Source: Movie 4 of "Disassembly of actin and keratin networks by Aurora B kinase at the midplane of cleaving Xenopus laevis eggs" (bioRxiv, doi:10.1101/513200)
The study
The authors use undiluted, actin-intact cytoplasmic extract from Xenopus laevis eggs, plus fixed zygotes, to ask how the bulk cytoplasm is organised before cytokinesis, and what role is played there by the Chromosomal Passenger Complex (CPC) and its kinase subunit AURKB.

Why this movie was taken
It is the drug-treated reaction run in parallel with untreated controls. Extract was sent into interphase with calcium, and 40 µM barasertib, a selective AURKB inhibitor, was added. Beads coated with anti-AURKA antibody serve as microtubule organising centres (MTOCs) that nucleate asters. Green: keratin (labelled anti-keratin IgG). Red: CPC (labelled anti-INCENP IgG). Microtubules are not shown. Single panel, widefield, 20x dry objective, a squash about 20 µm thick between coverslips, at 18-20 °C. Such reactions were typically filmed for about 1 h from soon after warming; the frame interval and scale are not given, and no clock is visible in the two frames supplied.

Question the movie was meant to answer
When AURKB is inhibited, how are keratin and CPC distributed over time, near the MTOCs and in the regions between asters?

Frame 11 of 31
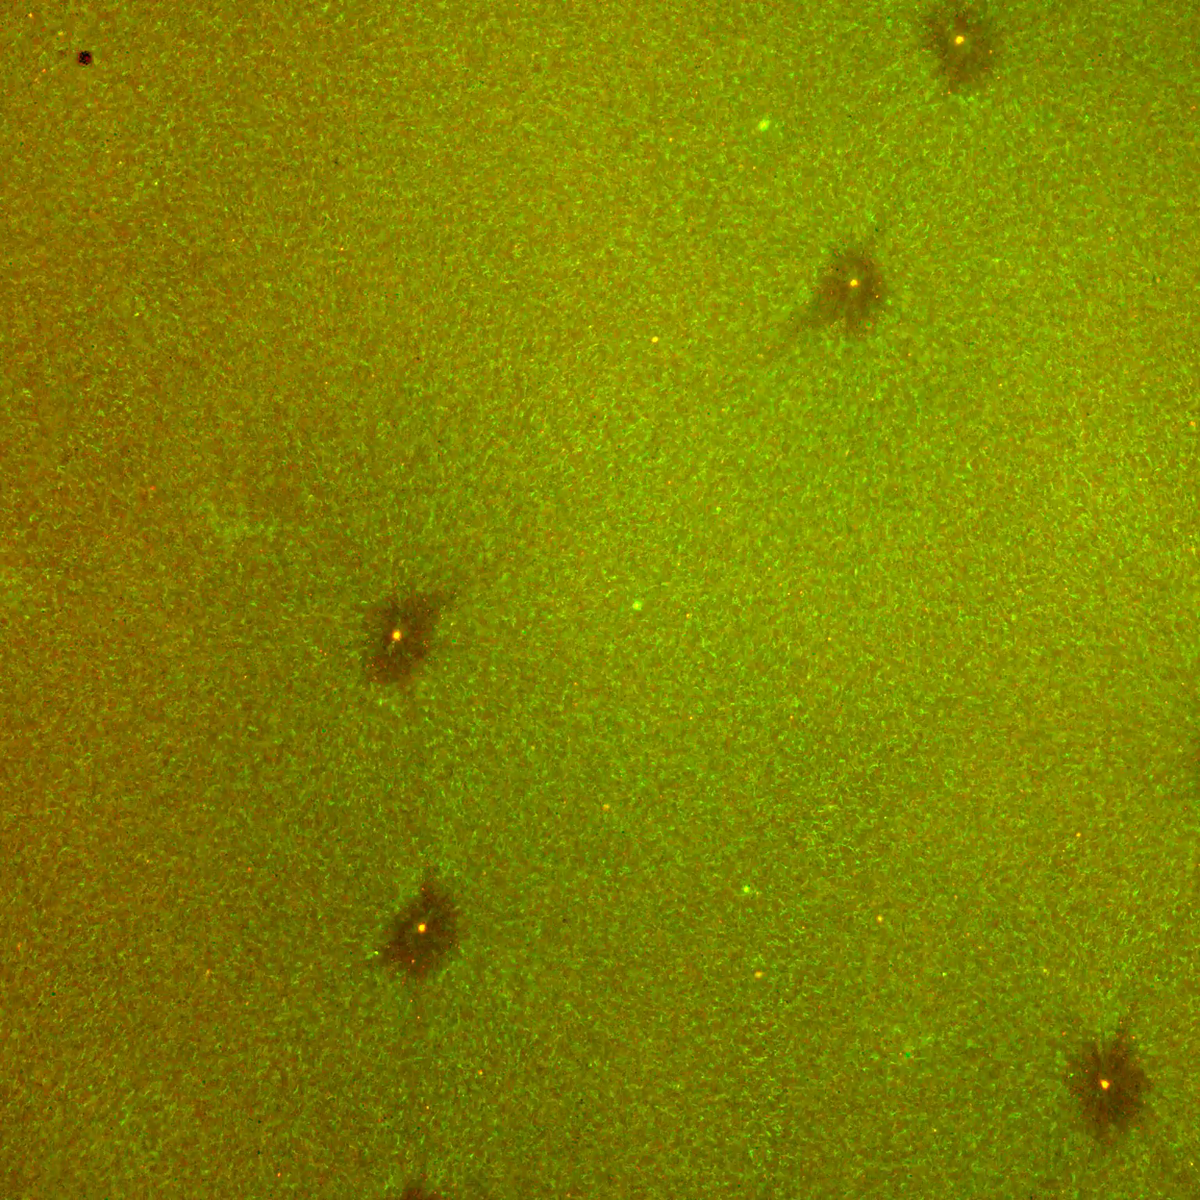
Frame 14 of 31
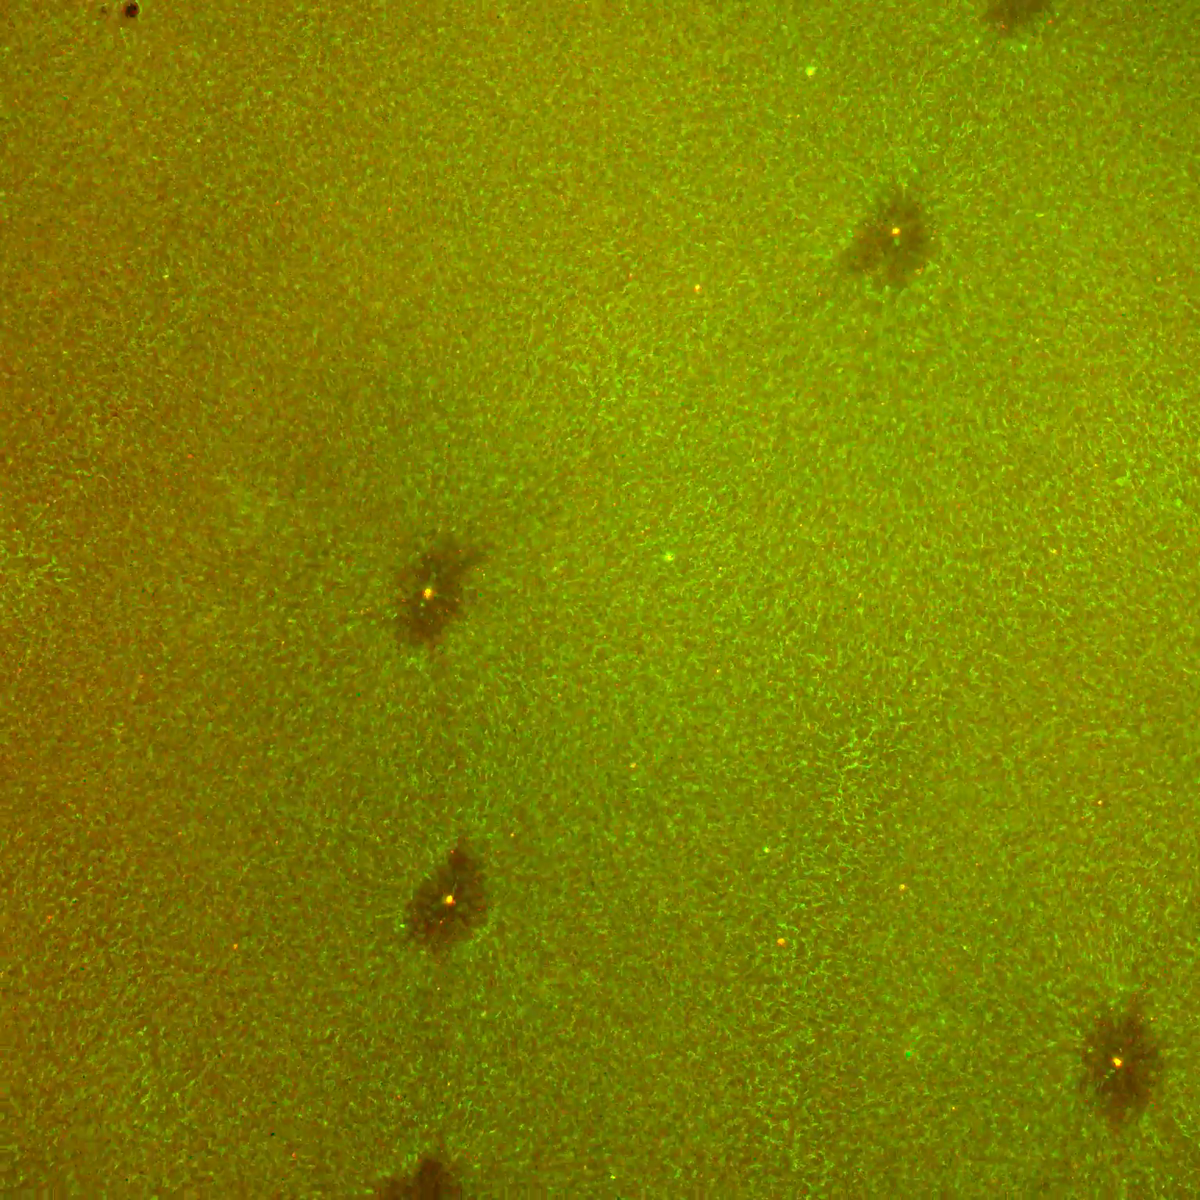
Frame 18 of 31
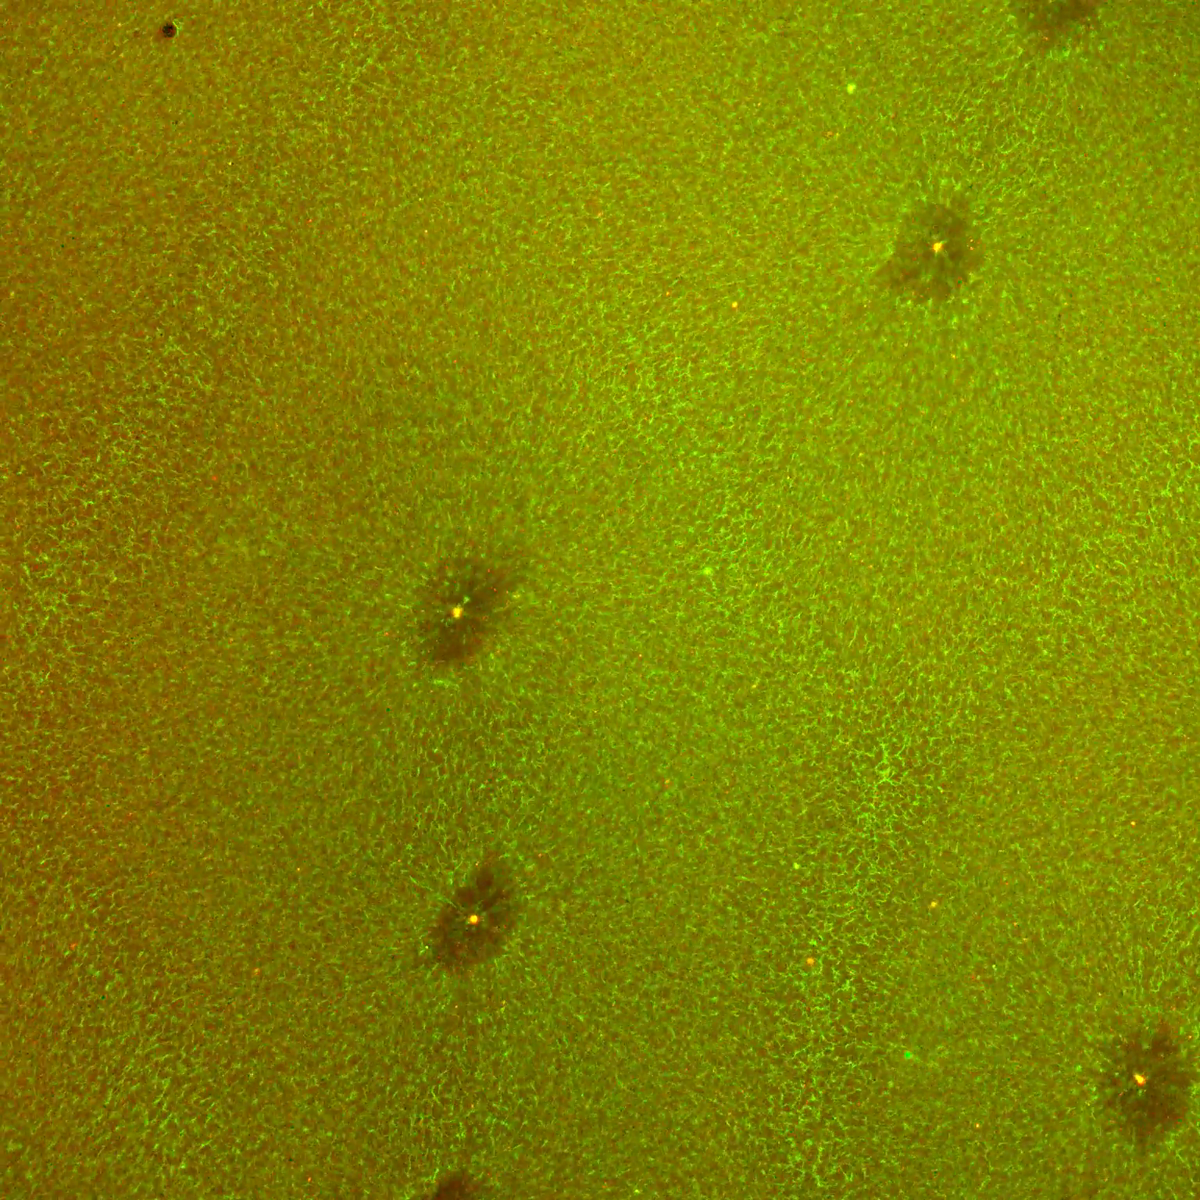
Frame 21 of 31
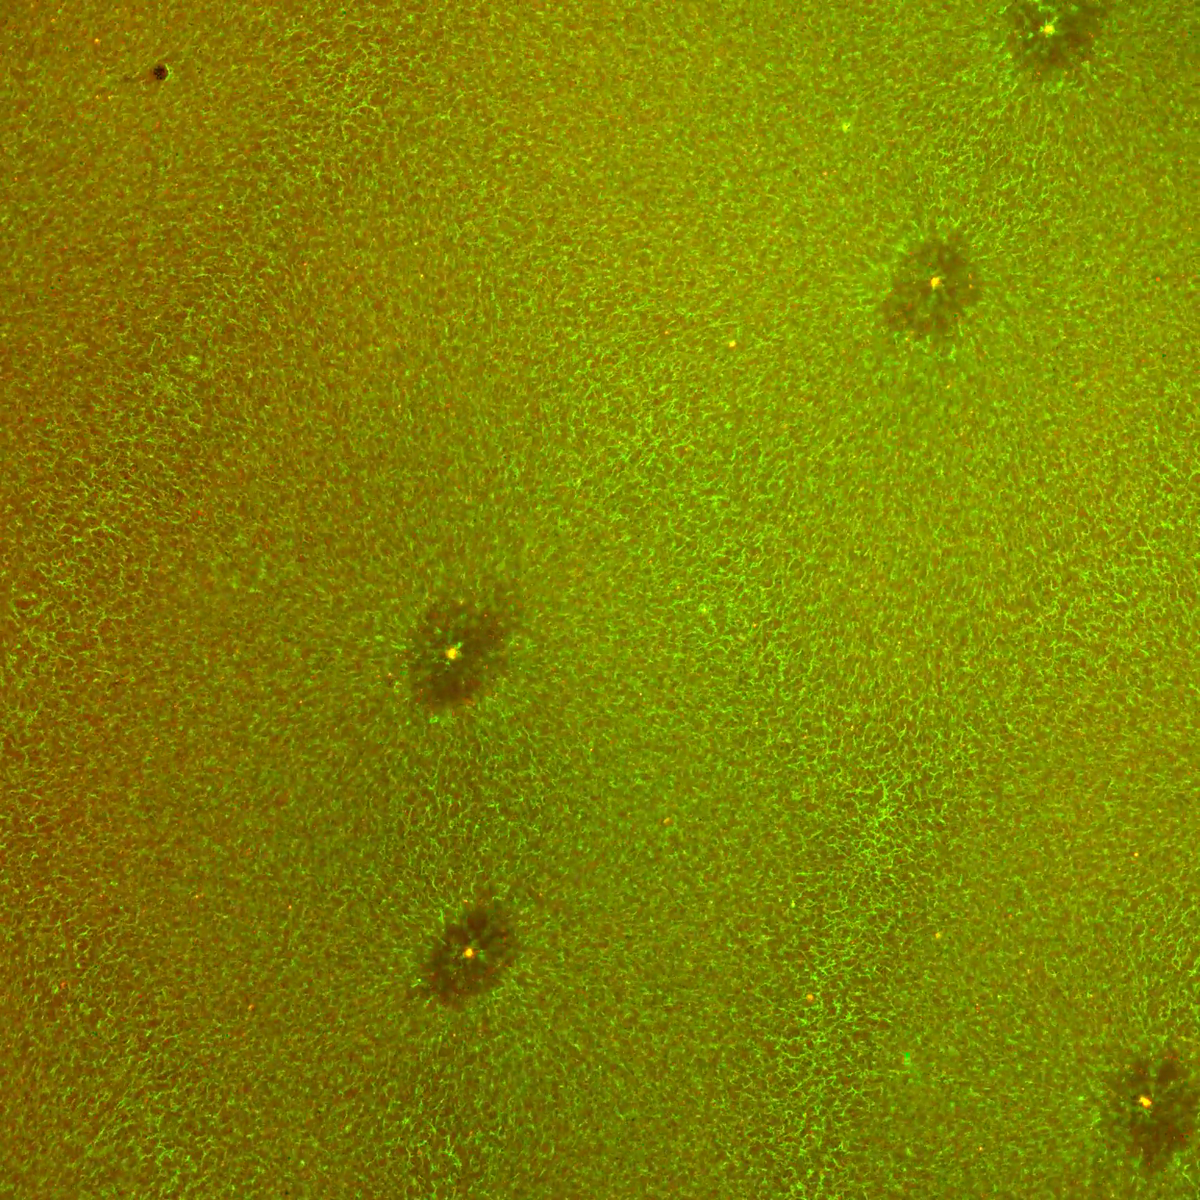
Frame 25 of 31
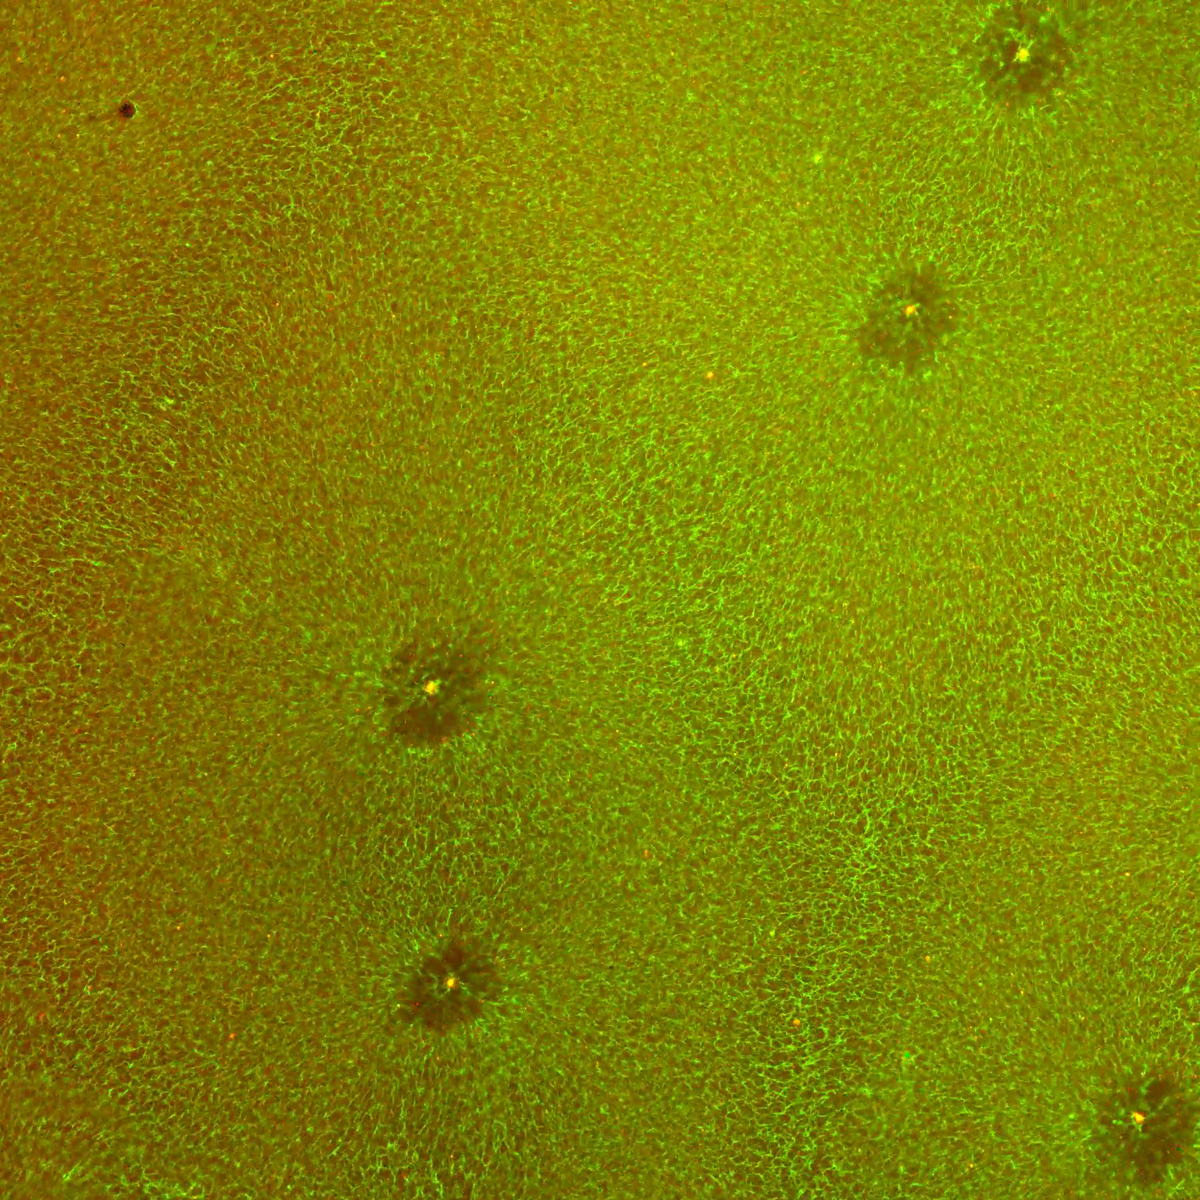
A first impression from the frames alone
With the kinase blocked, keratin coarsens first along the lines where it would normally be cleared. Seen: thick branched keratin threads appear as a band midway between the left-hand pair and the lower-right aster, then as a belt across the wide gap, and the two join at a junction before the rest of the field catches up. Known: in untreated extract, CPC lines form at aster boundaries and keratin is lost beside them. Inference: the boundary is not merely spared. It seems to favour keratin bundling when AURKB is off, perhaps because microtubules are sparse or antiparallel there, or because asters deliver keratin outward. So positional information survives without visible CPC.

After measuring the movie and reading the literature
Keratin coarsens early between asters without Aurora B
In one frog egg extract field with Aurora B blocked, keratin formed a coarse mesh early along boundaries between asters, clearly at two of four measured boundaries and weakly at the others, which sharpens a slight enrichment the authors already mention.

Not testable here, and needed for any causal claim: replicate keratin fields with drug, raw intensities, and microtubules registered to keratin. A global rotation and mirror null also failed before frame 21 (p 0.15, 0.14, 0.055 at frames 12, 14, 18; 0.007 at 21 and 25). What follows concerns one field.

When egg extract leaves mitosis, keratin grows from unresolved particles into a mesh. In untreated extract Aurora B removes that mesh between asters. With the kinase blocked, the first reader saw mesh appear first along those lines. The pixels largely agree. Texture maps show a band midway between the left-hand pair and the lower-right aster from frame 11-12, then weaker arms meeting it in a Y, on or near equidistant lines from the MTOCs. Of four boundaries measured, two are clear: 1.52 and 1.29 times their flanks at best. One arm is weak (1.08-1.20, proxy aster position), and the line within the left pair is absent at frames 12-14 and reaches 1.18 by 20. With about 2 min per frame from Figure 2C, the strongest band leads its flanks by 16-22 min; two others lead by about 9-14 min, less securely. By frame 31 the contrast has nearly gone.

Other results cut against a tidy story. A far-left arc is as strong without a visible aster pair to explain it. Mean keratin at the strongest band rises under 3% and later falls. The second boundary lies on brighter mid-field. Red texture rises with green, although its slope is the same in band and flank, so bleed-through is likelier than hidden CPC. Bead signal argues against focus.

Why there? At 18 min the EB1 panel of this field shows a gap where the strongest band later forms, and boundary tubulin falls at 2 of 2 boundaries in the parallel drug reaction. Sparse or late microtubules, outward keratin delivery, or both would fit; nothing here separates them. Positional information surviving is unsurprising, since asters still meet. The drug may not be needed: one control boundary also gains keratin, but a late-forming one in Movie 3C shows no band beforehand.

The paper, citing this movie, says keratin was sometimes slightly enriched at aster boundaries under barasertib and suggests kinesin transport; its 48 min panel shows the band. A later preprint describes a thin keratin layer at untreated midplanes. The core is therefore already reported. What remains new is a lead in time, seen in one field. It weakly questions whether boundary keratin in controls must come from fragments freed by Aurora B.

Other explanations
Shares of the remaining doubt or of the mix; none excluded outright. (1) Outward kinesin transport alone, the authors' suggestion, about 25%: fits cleared MTOC zones; small intensity gain speaks weakly against. (2) Local bundling where microtubules are sparse, no net transport, about 20%: fits; no microtubule data in this movie. (1) and (2) are the pure forms of the main account. (3) Focus, thickness or illumination, about 10%: bead signal steady over f8-25 (145-166) and the L2-LR band follows drifting asters; but the L1-U1 profile sits on a brighter mid-field (green 1.05, red 1.02-1.05 at f8-16, before and during the band), and field-wide texture dips at f13-14. (4) Residual CPC, about 5%: mean red at L2-LR is 0.94-1.00 (no ridge), and red-on-green slope matches band to flank (0.31 vs 0.32, f18); but red texture is raised 1.13-1.32 there and red-green correlation is slightly higher in the band (0.61 vs 0.54), which I attribute to bleed-through or codec. (5) Effect created by the drug, about 10%: 3A control keratin also gains on the line (peak/median 1.30 f7, 1.53 f11), though CPC bleed-through may add to it and its peak is 20-37 px off midpoint; 3C control shows none beforehand.

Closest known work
Nearest: the source preprint 10.1101/513200 (opened), same movie, reports slight boundary enrichment and kinesin transport; left as new is only the lead in time and the texture measurement in one field. PMC13640693 (passages opened): untreated cycling extract, thin layer of keratin aggregates at the midplane centre; AURKB active, not a broad early mesh; passages read do not report keratin coarsening under barasertib. PMC7759381 (passages opened): keratin moves with asters; no boundary coarsening in passages read. PMC12516129 (abstract only): acentrosomal asters needing Aurora B; different question.

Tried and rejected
Distance from nearest MTOC as the driver: near-boundary coefficient 0.18-0.29 against -0.025 to +0.027 per 100 px. Global rotation null as early proof: not significant before f21. Dependence on aster separation: withdrawn, four boundaries do not order cleanly. F-actin counterpart in 2A: A1-A3 0.86-0.97; A3-A4 1.05, 1.17, 1.11, 0.95, 0.97, a transient rise at one of two boundaries only. Not run, needed for cause: raw-intensity mass balance, EB1/keratin registration, keratin transport (photoactivation), replicate drug fields; none available here.

